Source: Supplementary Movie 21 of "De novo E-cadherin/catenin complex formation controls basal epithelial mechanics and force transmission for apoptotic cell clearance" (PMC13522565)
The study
The authors film the outer surface epithelium of living zebrafish embryos (blastula to gastrula), which can engulf apoptotic cells, and test what the adhesion protein E-cadherin and its partner catenins do in this.

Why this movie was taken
It is most likely the control (no morpholino) for a comparison with E-cadherin-depleted embryos. The host carries Myosin II-GFP (myl12.1-EGFP, regulatory light chain). Cells from a wild-type donor, made apoptotic with Bax and marked with the membrane label Lyn-tdTomato, were transplanted beneath its epithelium. Left: Myosin II, epithelial cross-section plane. Middle: Myosin II, epithelial basal plane (purple low, orange-yellow high; inferred colour scale). Right: apoptotic Bax+ cells (grey). The clock, read as h:min:s, runs from 00:00:00 to 01:19:22; the paper gives 30 to 60 s between frames for such recordings. Scale bar length is not stated.

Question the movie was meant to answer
Does Myosin II signal in the epithelial cells change where apoptotic cells are present, and if so in which plane, where and for how long?

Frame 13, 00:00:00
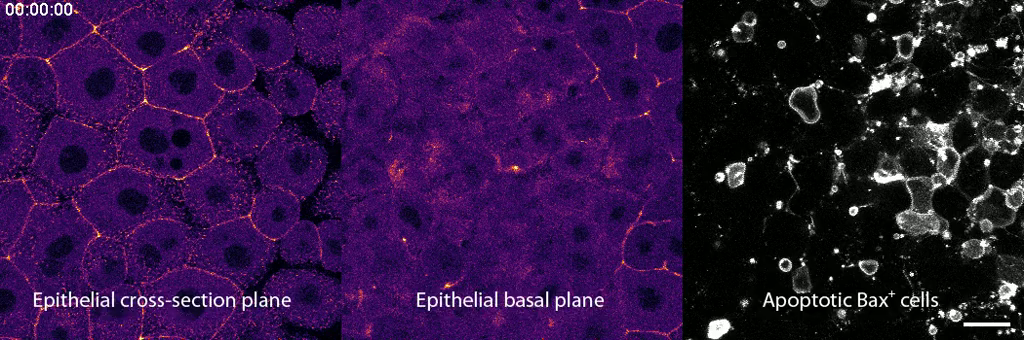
The surface epithelium of the early zebrafish embryo is a thin sheet sealed by cell–cell junctions, and it also clears dying cells. From other work on this tissue, its cells extend basal protrusions and phagocytic cups around apoptotic targets below. Actin builds these structures, while Myosin II, the contractile motor, tensions junctions and cortex and could help shape or close a cup. The experiment asks whether apoptotic cells redistribute this motor.

At the start, Myosin II is concentrated along many epithelial borders and at the vertices where cells meet, consistent with a contractile junctional network, and is excluded from nuclei. Toward one side the sheet probably curves down, because epithelial junctions and nuclei appear there in the basal plane. The cross-section then cuts those cells near their domed apical surface: the speckled edges are probably apical Myosin II and the dark gaps the medium outside. Elsewhere the basal plane shows weaker, diffuse signal, hazy patches and one intense short focus, which could be a local contractile assembly.

The Bax+ donor cells are already at mixed stages: some retain a continuous membrane outline, while others are reduced to small rounded bodies and debris. One epithelial cell contains several round Myosin-free compartments besides its likely nucleus. These may be phagosomes, implying uptake before filming, but this frame alone does not show engulfment or link the basal Myosin to a target.

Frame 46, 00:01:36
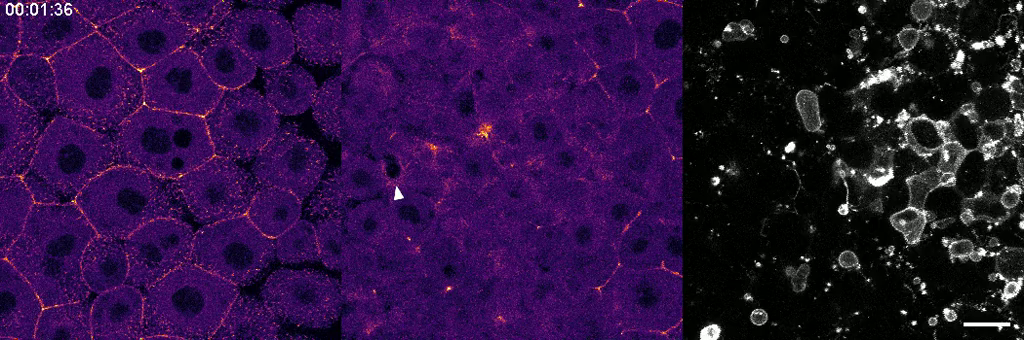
An epithelial cell is probably internalising a Bax+ target at the site the authors' arrowhead marks. There, one of the hazy basal Myosin II patches noted at the start lies directly over a small apoptotic body, so at least that patch does coincide with a target. By 00:00:48 the Myosin II has loosened into a faint arc while the body is still present. By 00:01:36 the body has left the donor plane, and the epithelium has a round, Myosin-poor hollow with a weak rim there.

This order suggests brief Myosin recruitment to a closing cup, then loss of Myosin as a phagosome forms. The target could instead have shifted in depth, or a nucleus could have entered the plane.

Elsewhere, the intense basal focus fades and a new burst flares, so these assemblies turn over within a minute or so; their link to targets is unclear. Junctional Myosin II barely changes, making any response local and basal so far. Nearby donor bodies keep rounding and lobing.

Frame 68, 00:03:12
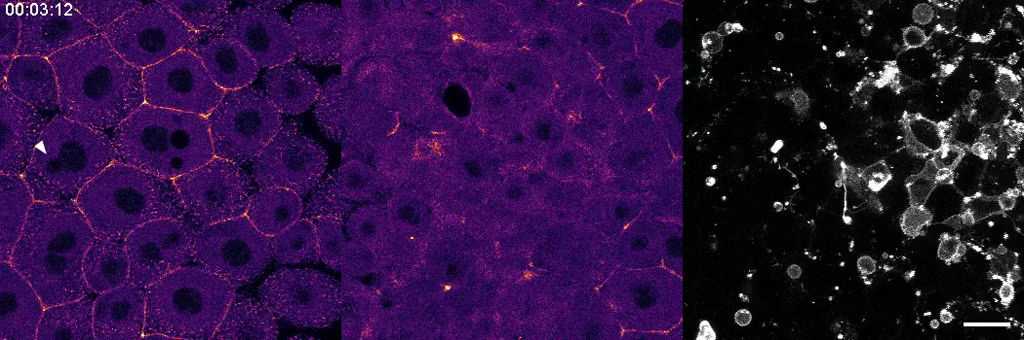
The epithelial cell is probably carrying its new phagosome away from the basal surface. The Myosin-poor hollow shrinks in the basal plane by 00:02:24 and is gone by 00:03:12, when a small round compartment lies beside the nucleus at the same lateral position in the cell body. That favours internalisation over a passing nucleus. What drives the movement is not shown.

A larger contact follows nearby. At 00:01:36 the bright basal Myosin II burst sat beside one end of an elongated Bax+ body. By 00:02:24 the burst has dispersed and a hollow, darker than the nuclei, has opened over the body, which fades from the donor plane by 00:03:12. Donor cells carry no Myosin-GFP, so the hollow may simply be the body itself pushing up into the basal plane. Myosin again precedes the hollow, but this shows indentation at most, not uptake.

Junctional Myosin II stays steady. Another basal patch loosens into a mesh, but one focus persists for the whole interval, so not all of these assemblies turn over within a minute as I suggested.

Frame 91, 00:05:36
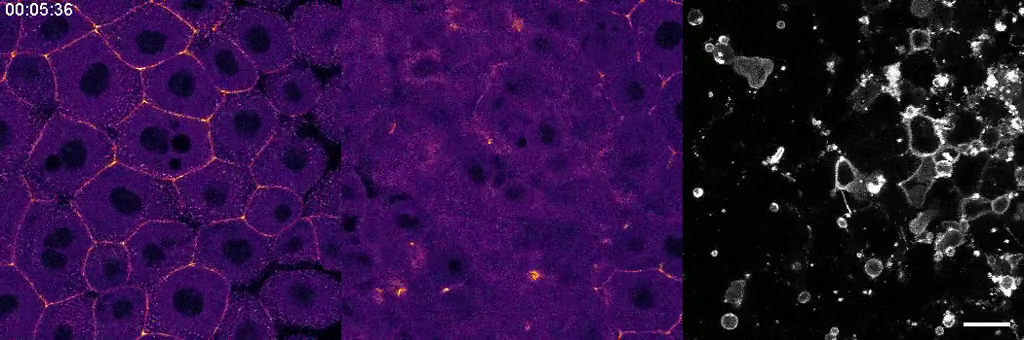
The first phagosome now looks settled inside the epithelial cell. The round, Myosin-poor compartment beside the nucleus sharpens by 00:04:00 and is still there at 00:05:36, with no visible Myosin II coat, so Myosin involvement at this site seems confined to early basal contact.

The large hollow was probably an indentation. A Bax+ body reappears near it at 00:04:00, then lies farther away in a new shape as the hollow vanishes, and no matching compartment appears in the cell body. The body may have crawled or been pushed; in other work, epithelial protrusions push apoptotic targets.

Basal Myosin II flares at two other targets. Beside one rounded body the patch dims at 00:04:00, then returns brighter, suggesting pulses during prolonged contact. Another burst appears where an elongated body has just come into view. Neither yet shows a phagosome, so a burst alone does not predict uptake. Junctional Myosin II remains steady.

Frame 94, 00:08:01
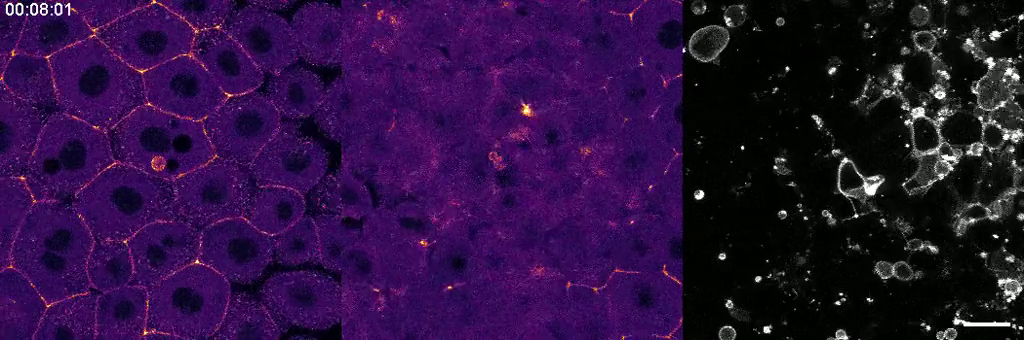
The epithelial cell that already held several Myosin-poor compartments now shows one wrapped in Myosin II. A bright shell appears beside its nucleus at 00:08:01, with a fainter ring in the basal plane at almost the same lateral position, just above the tip of a triangular Bax+ body. The shell was absent at 00:07:12, so it assembled within about 50 s. It may surround a newly taken-up fragment or an older phagosome recruiting an actomyosin coat; the Lyn channel does not settle which. Myosin is therefore not always limited to early basal contact, as I suggested.

Basally, a small focus at 00:07:12 flares strongly by 00:08:01 at the edge of an irregular Bax+ body that is thinning. The earlier burst over the rounded body disperses by 00:06:24 while that body persists, again without visible uptake. Myosin patches also flicker near a large Bax+ body that rounds up as it shifts away, compatible with pushing or its own motility. Junctional Myosin II shows no matching surge.

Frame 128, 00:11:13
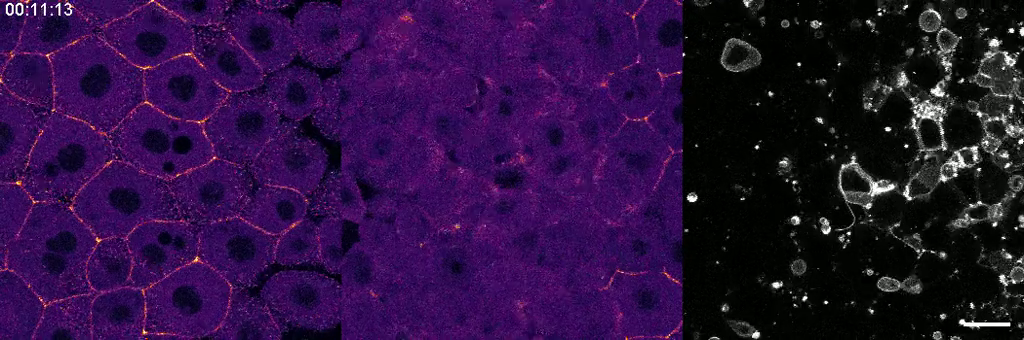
The epithelial cell has dismantled its Myosin II shell. The shell beside the nucleus shrinks by 00:09:37 and is gone by 00:10:25, while the uncoated compartments next to it remain. In step with it, the basal ring widens into an irregular contour over the tip of the triangular Bax+ body, then disperses. Shared position and timing suggest one deep actomyosin-lined invagination, or a cup, cut at two levels, rather than an older phagosome acquiring a coat. The target persists below a basal hollow at 00:11:13, so the cup may have pinched off a fragment or retracted; neither is shown.

At the authors' new arrowhead, a basal hollow appears at 00:08:49, gains a Myosin II rim by 00:09:37 and vanishes by 00:10:25. This is probably another brief uptake, though no matching Lyn-marked body is clear. Here Myosin follows the hollow's appearance.

The strong basal flare at 00:08:01 collapses within 50 s while its Bax+ body persists and rounds, so bursts still do not predict uptake. Junctional Myosin II stays steady.

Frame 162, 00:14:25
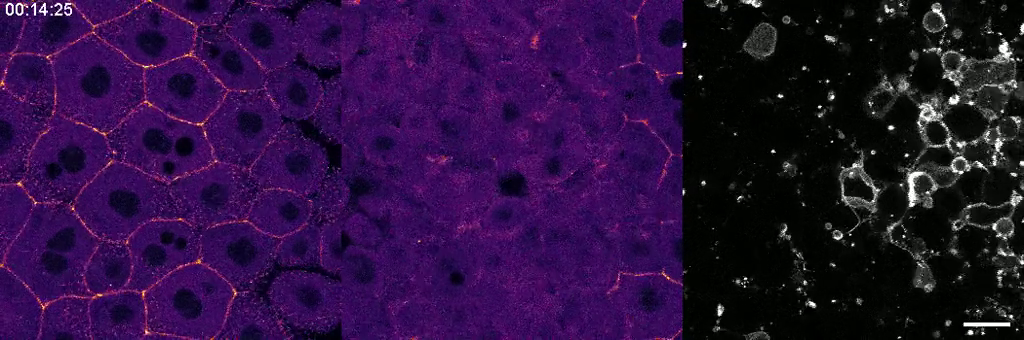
The epithelial cell at the authors' arrowhead has probably completed an uptake: a round, Myosin-poor compartment becomes clear beside its nucleus by 00:12:01 and remains at 00:14:25 without a Myosin II coat. It lies where the brief hollow of the last interval was, but I cannot link it to a particular target. A neighbouring cell's small compartment, already visible at 00:08:49, only comes more clearly into section.

In a cell where the sheet curves down, a thin Myosin II ring first seen at 00:10:25 reappears, wider, at 00:12:01–00:12:49 over a large Bax+ cell topped with bright debris, then vanishes without a clear compartment.

A second uptake may be starting where a small rounded Bax+ body leaves the donor plane by 00:12:01. The basal dark spot over its position becomes compact and darker than most nuclei by 00:14:25, though a nucleus could contribute.

The triangular Bax+ body stays below its basal hollow, which deepens as nearby Myosin II fades. Sustained indentation therefore needs no strong Myosin rim. Its bright lateral membrane shifts over an unlabelled round cell by 00:12:49, then caps another Bax+ body. Junctional Myosin II stays steady.

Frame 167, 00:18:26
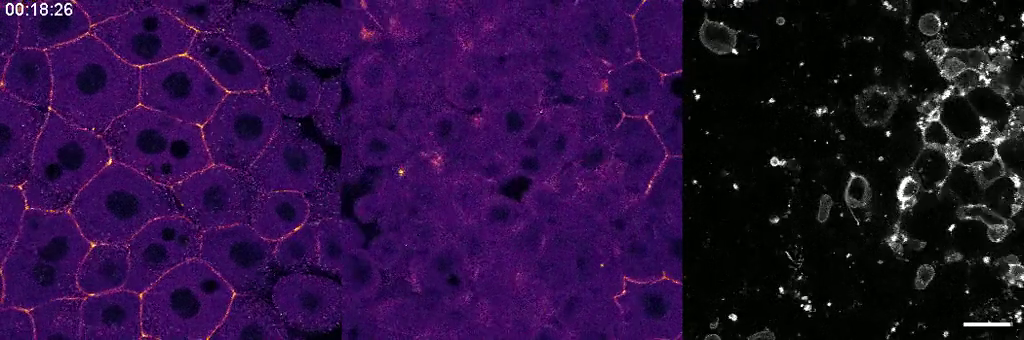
The epithelial cell that built the earlier Myosin II shell has probably made another brief cup at the same target. A small crescent forms beside its nucleus at 00:15:14, becomes ring-like by 00:16:02–00:16:50 and disperses by 00:17:38, with a matching early basal signal near the upper end of the formerly triangular Bax+ body. The basal hollow persists and no clear new compartment follows. The target shrinks in its plane to a small oval, so repeated nibbling is possible, but failed cups or tilting would look similar.

Elsewhere, a large Bax+ body shifts nearly its own width by 00:15:14, as basal Myosin II appears on its trailing side. The patch then stays over the body beyond 00:17:38, favouring sustained mechanical contact, possibly pushing.

A neighbouring epithelial cell gains a round, uncoated compartment beside its nucleus by 00:16:02, a probable phagosome of unknown source. The suspected uptake under the compact basal dark spot gains no support: the spot fades without a clear new compartment. Junctional Myosin II stays steady.

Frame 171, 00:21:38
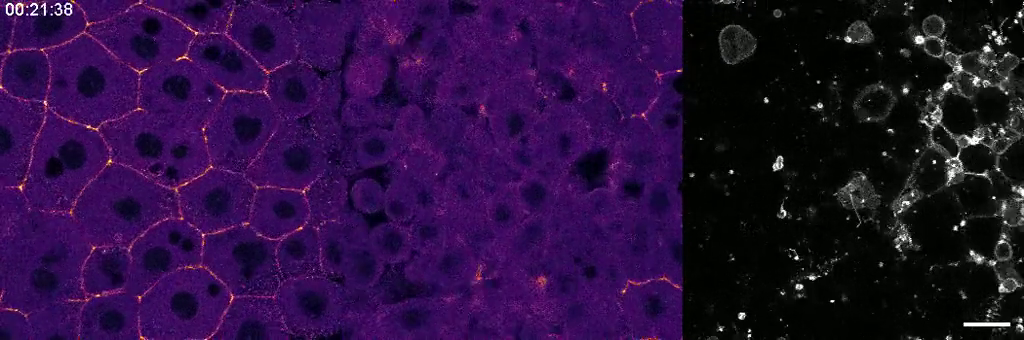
The epithelium has probably started another uptake, at a small rounded Bax+ body, and without visible Myosin II recruitment. The body fades from the donor plane between 00:19:14 and 00:20:50 while a compact, Myosin-poor hollow appears over it in the basal plane, but Myosin beside the hollow stays at background. At 00:21:38 the cross-section lies deeper and shows a dark lobe beside a nucleus above the hollow, possibly the same compartment. A burst shorter than the 48 s sampling could have been missed.

In the repeatedly active cell, a small compartment lies by 00:19:14 where its second Myosin II ring had been. It fades by 00:20:50, and Myosin crescents return around the spot at 00:21:38. The ring may thus have taken in a fragment, or it may coat a compartment that drifts through the section.

The long-standing hollow over the oval, tailed Bax+ body closes while the target persists and spreads, favouring relaxed indentation over engulfment. A new hollow widens over a Lyn-outlined round cell near the donor cluster, which may be pressing on the epithelium. Basal Myosin II also shifts with a large Bax+ body that rounds up. Junctional Myosin II shows no surge.

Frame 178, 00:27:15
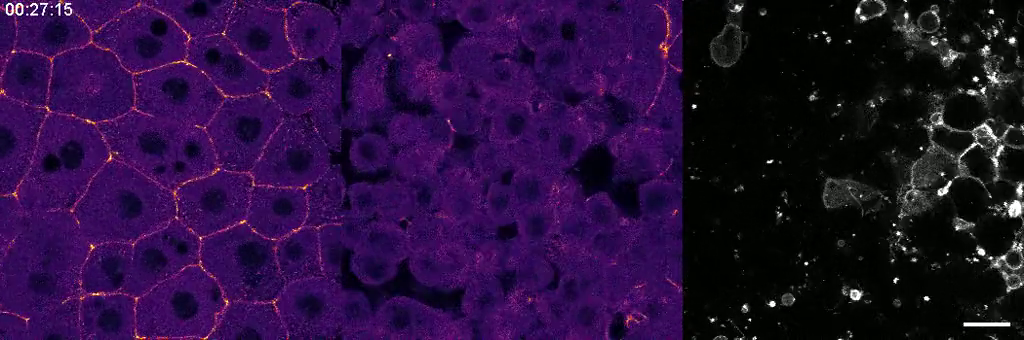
The epithelial cell that twice built a Myosin II ring at one site builds a third. A speckled patch at 00:22:27 tightens by 00:23:15 into a ring around a small dark centre beside its nucleus, persists at 00:24:51 and is gone by 00:25:39, again near the upper edge of the tailed Bax+ body. A small compartment lies there at 00:26:27, but one was there before the ring too. The cell may be making repeated cups, or re-coating an existing compartment; in macrophages, actin coats can flash repeatedly around phagosomes (PMC2920849).

A different, large epithelial cell has probably entered mitosis: its nucleus is sharp at 00:26:27 and gone at 00:27:15.

The compact hollow left where the small rounded Bax+ body vanished stays in the basal plane until 00:26:27, uncoated. Basal Myosin II also returns over the large, distant Bax+ body at 00:24:51–00:25:39, as that body becomes bean-shaped and then bilobed. The epithelium may be pressing on it, though apoptotic blebbing could suffice. Another round Bax+ body fades into fragments.

Basal gaps open across the field at 00:27:15, probably because the section is deeper. Junctional Myosin II stays steady.

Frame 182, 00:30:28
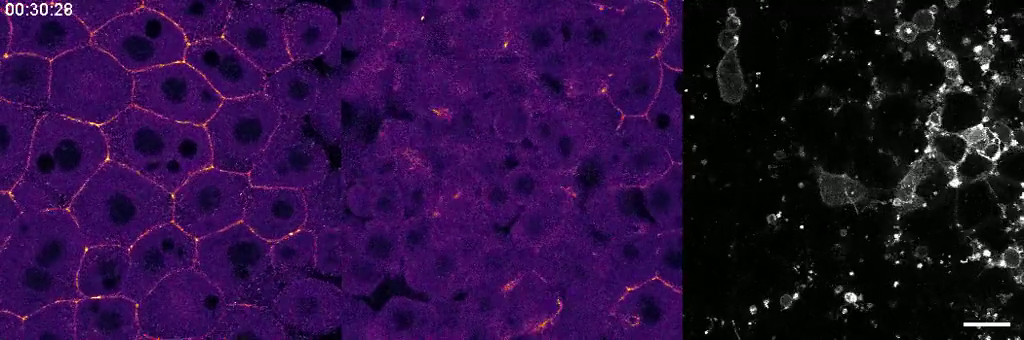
Two epithelial cells are now probably in mitosis. The large cell that lost its nucleus at 00:27:15 stays nucleus-free and rounds up. A second, near the lower edge, still has a nucleus at 00:29:40 but not at 00:30:28, while neighbours keep theirs, consistent with nuclear envelope breakdown; its uncoated compartment remains. Basal Myosin II appears beneath this second cell at 00:29:40 and strengthens into an arc along its border by 00:30:28. Small Bax+ bodies lie below, so this may be a target response, but mitotic cortical contraction or the section catching the junction could also explain it.

Other basal bursts come and go where the Lyn channel shows little more than specks; one lies at the edge of the first nucleus-free cell, so mitosis rather than a target may explain it. No fourth ring forms at the repeatedly active site.

The basal gaps, including most of the hollow near the donor cluster, close together by 00:28:03. This fits a shallower section. Bax+ cells elongate and flatten between unlabelled cells; the distant bilobed body stretches and keeps small blebs. Established compartments persist, and junctional Myosin II stays steady.

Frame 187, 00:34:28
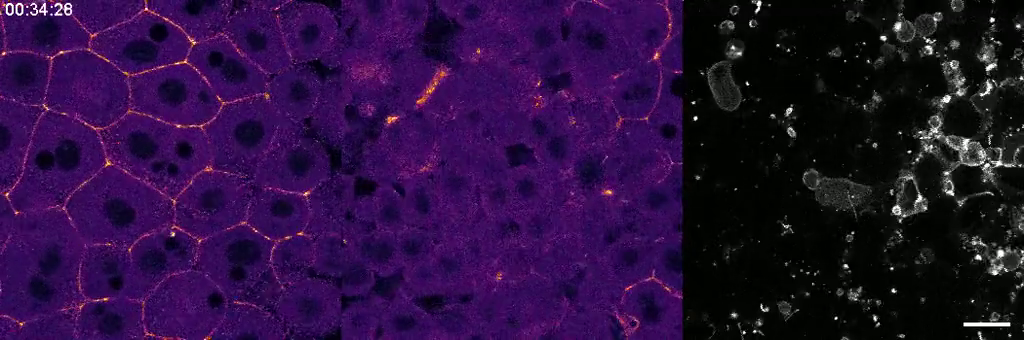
The first nucleus-free epithelial cell is probably starting cytokinesis. Between 00:33:40 and 00:34:28, about 7 min after its nucleus vanished, Myosin II assembles into a straight basal band across its middle, far longer than the target-associated patches. A contractile ring starting at the basal side is the best explanation, since only small fragments lie below. The cell near the lower edge also stays without a nucleus and rounds up; its basal arc weakens by 00:31:16 but lingers to about 00:33:40, favouring mitotic contraction.

The uptake at the small rounded Bax+ body now looks complete. A dark, uncoated compartment becomes clear beside a nucleus by 00:31:16, close to where the basal hollow had been, and stays there to 00:34:28. That puts roughly 12 min between loss of the target and a settled compartment, with no Myosin II ring seen.

A separate Myosin II focus lies from 00:31:16 near one end of the large, distant Bax+ body and in line with the new band, so it may belong to the division or to the target. In another cell a dark-centred basal Myosin II ring forms by 00:32:52 beside a border and persists; the scale bar hides any target. Junctional Myosin II stays steady.

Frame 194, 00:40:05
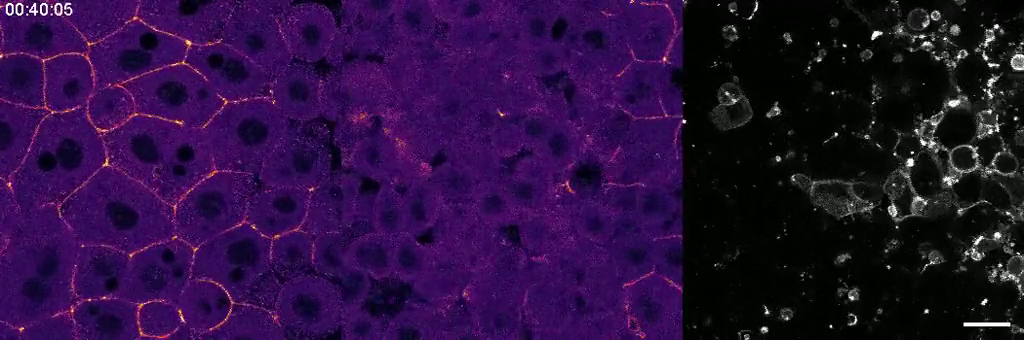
Two epithelial cells complete division, confirming both suspected mitoses. In the upper one, the straight basal Myosin II band thins by 00:36:04 and disperses by 00:37:41, as a Myosin-lined border separates two daughters whose nuclei then become visible. The nucleus-free cell near the lower edge assembles a similar band by 00:37:41, again about 7 min after losing its nucleus; it fades by 00:39:17 as two daughters form. Myosin II therefore appears to power cytokinesis basally, then remains along the new borders. One lower daughter probably inherits the uncoated compartment. The focus by the large, distant Bax+ body joins the upper band at 00:36:04 and fades with it, so it was probably division machinery.

The dark-centred Myosin II ring beside a border is brightest at 00:36:04–00:38:29 and still there at 00:40:05. At more than 7 min it far outlasts the usual bursts, so it may be a stalled cup, or a coat on a pit or compartment.

A Myosin II burst over Bax+ bodies at the cluster edge peaks around 00:38:29 and becomes an arc beside a dark hollow by 00:40:05; uptake, indentation or a nucleus could explain this. No new phagosome is clear.

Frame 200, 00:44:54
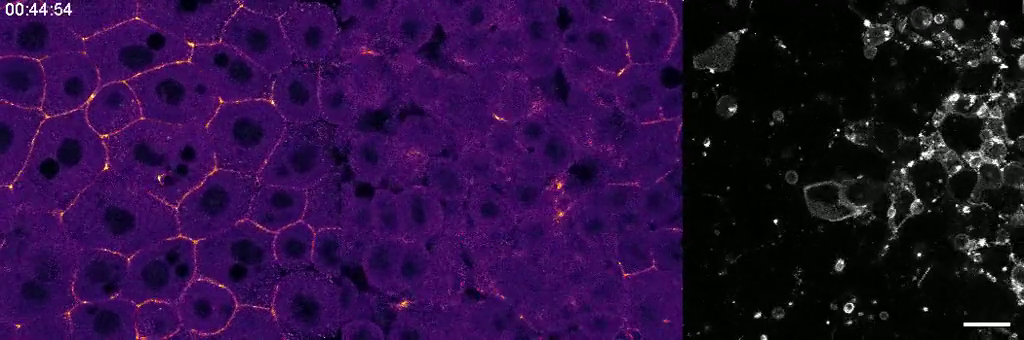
The epithelial cell that has repeatedly formed Myosin II rings resumes at the same place. A bright crescent appears beside its nucleus at 00:40:53, becomes a faint ring by 00:41:41, weakens by 00:44:06 and returns as a short crescent at 00:44:54. It caps a small compartment that has lain there uncoated since about 00:31, so Myosin II is probably re-coating that compartment, or the blind end of a pit that reaches it from below. The former triangular Bax+ body persists below, so a further bite at it is possible but not shown.

Another cell does something similar: beneath a compartment already in its cell body, a thin basal Myosin II ring appears at 00:40:53–00:41:41 and again at 00:43:17.

Basally, the arc beside the dark hollow spreads by 00:43:17 into foci over small Bax+ bodies at the cluster edge. These last to 00:44:54 while the hollow shrinks without a clear new compartment, favouring prolonged contact or relaxing indentation.

The large, distant Bax+ body detaches from its rounded lobe and moves away by 00:42:29. Myosin II appears toward its destination at 00:40:53 and flares over it from 00:44:06, so it may crawl rather than be pushed from behind. Junctional Myosin II stays steady.

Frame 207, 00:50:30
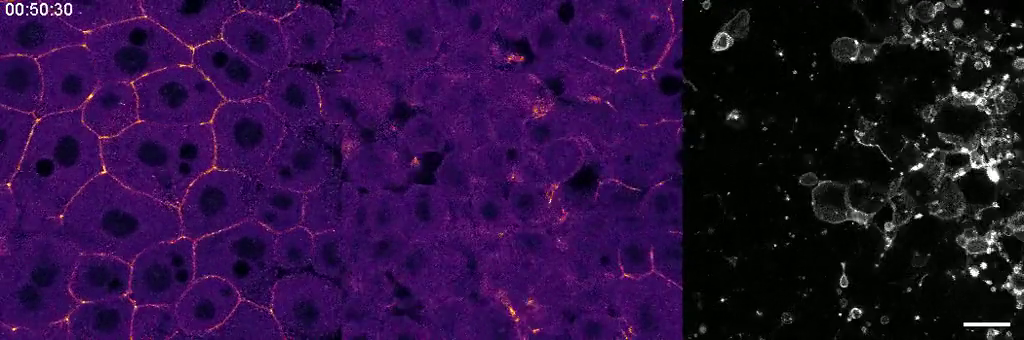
The epithelium keeps probing several Bax+ targets at its basal surface, still without a clear uptake. In the repeatedly active epithelial cell the Myosin II crescent shrinks to a speck by 00:47:18 and vanishes by 00:48:54. The small compartment it capped also leaves the section at 00:48:54, by moving in depth, fusing or emptying, while the target persists below. In the other cell with a compartment-linked ring, the ring returns at 00:45:42–00:46:30 and fades.

At a pair of small bodies near the lower edge, Myosin II gathers between them at 00:45:42 and condenses into an intense focus at 00:46:30. The upper body stretches into a teardrop over the same two frames and stays drawn out after the focus disperses by 00:48:54. The shared timing favours epithelial pulling or squeezing, though apoptotic reshaping could coincide. Myosin flares again over the lower body at 00:49:42.

Basal Myosin II also pulses from 00:47:18 over a body that rounds up and moves away from the cluster. The earlier foci at the cluster edge disperse, then one returns. A new angular basal gap lacks a matching target and may be intercellular space. Junctional Myosin II stays steady.

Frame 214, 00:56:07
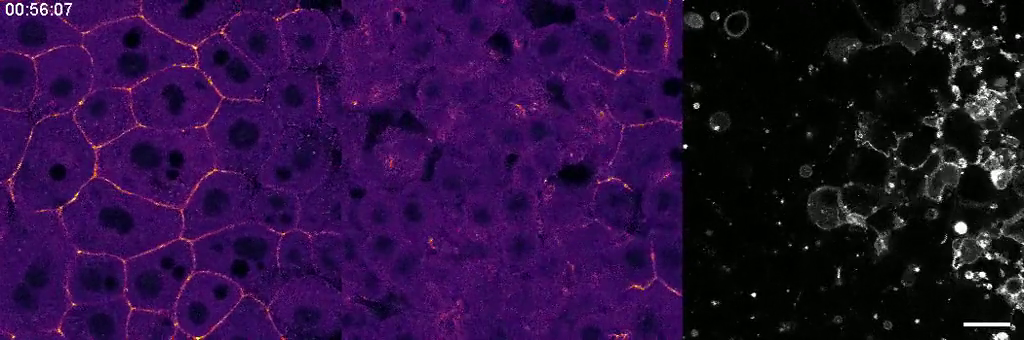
A third epithelial cell has probably entered mitosis, and it is the cell that took up the small Bax+ body at the start of the movie. Its nucleus disappears between 00:51:19 and 00:52:07 while neighbours keep theirs, consistent with nuclear envelope breakdown. The phagosome it formed by 00:03:12 has stayed beside that nucleus for about 49 min and now remains, uncoated, in the nucleus-free cytoplasm. Basally, gaps widen beside the cell from 00:53:43, and by 00:56:07 they border a rounded contour with scattered Myosin II foci. Mitotic rounding could pull it from its neighbours, so the earlier angular gap alongside may partly reflect this. No division band is visible yet.

Elsewhere, Myosin II gathers over an oval Bax+ body at the cluster edge around 00:52:07; the body shrinks or leaves the plane by 00:53:43 and the signal disperses. The pair of small bodies near the lower edge also fades as its Myosin flare subsides. Neither site gives a clear new phagosome, so uptake, breakup and a depth shift all remain possible.

A compact Bax+ body appears in the cluster at 00:55:19 without an obvious Myosin burst. Junctional Myosin II stays broadly steady.

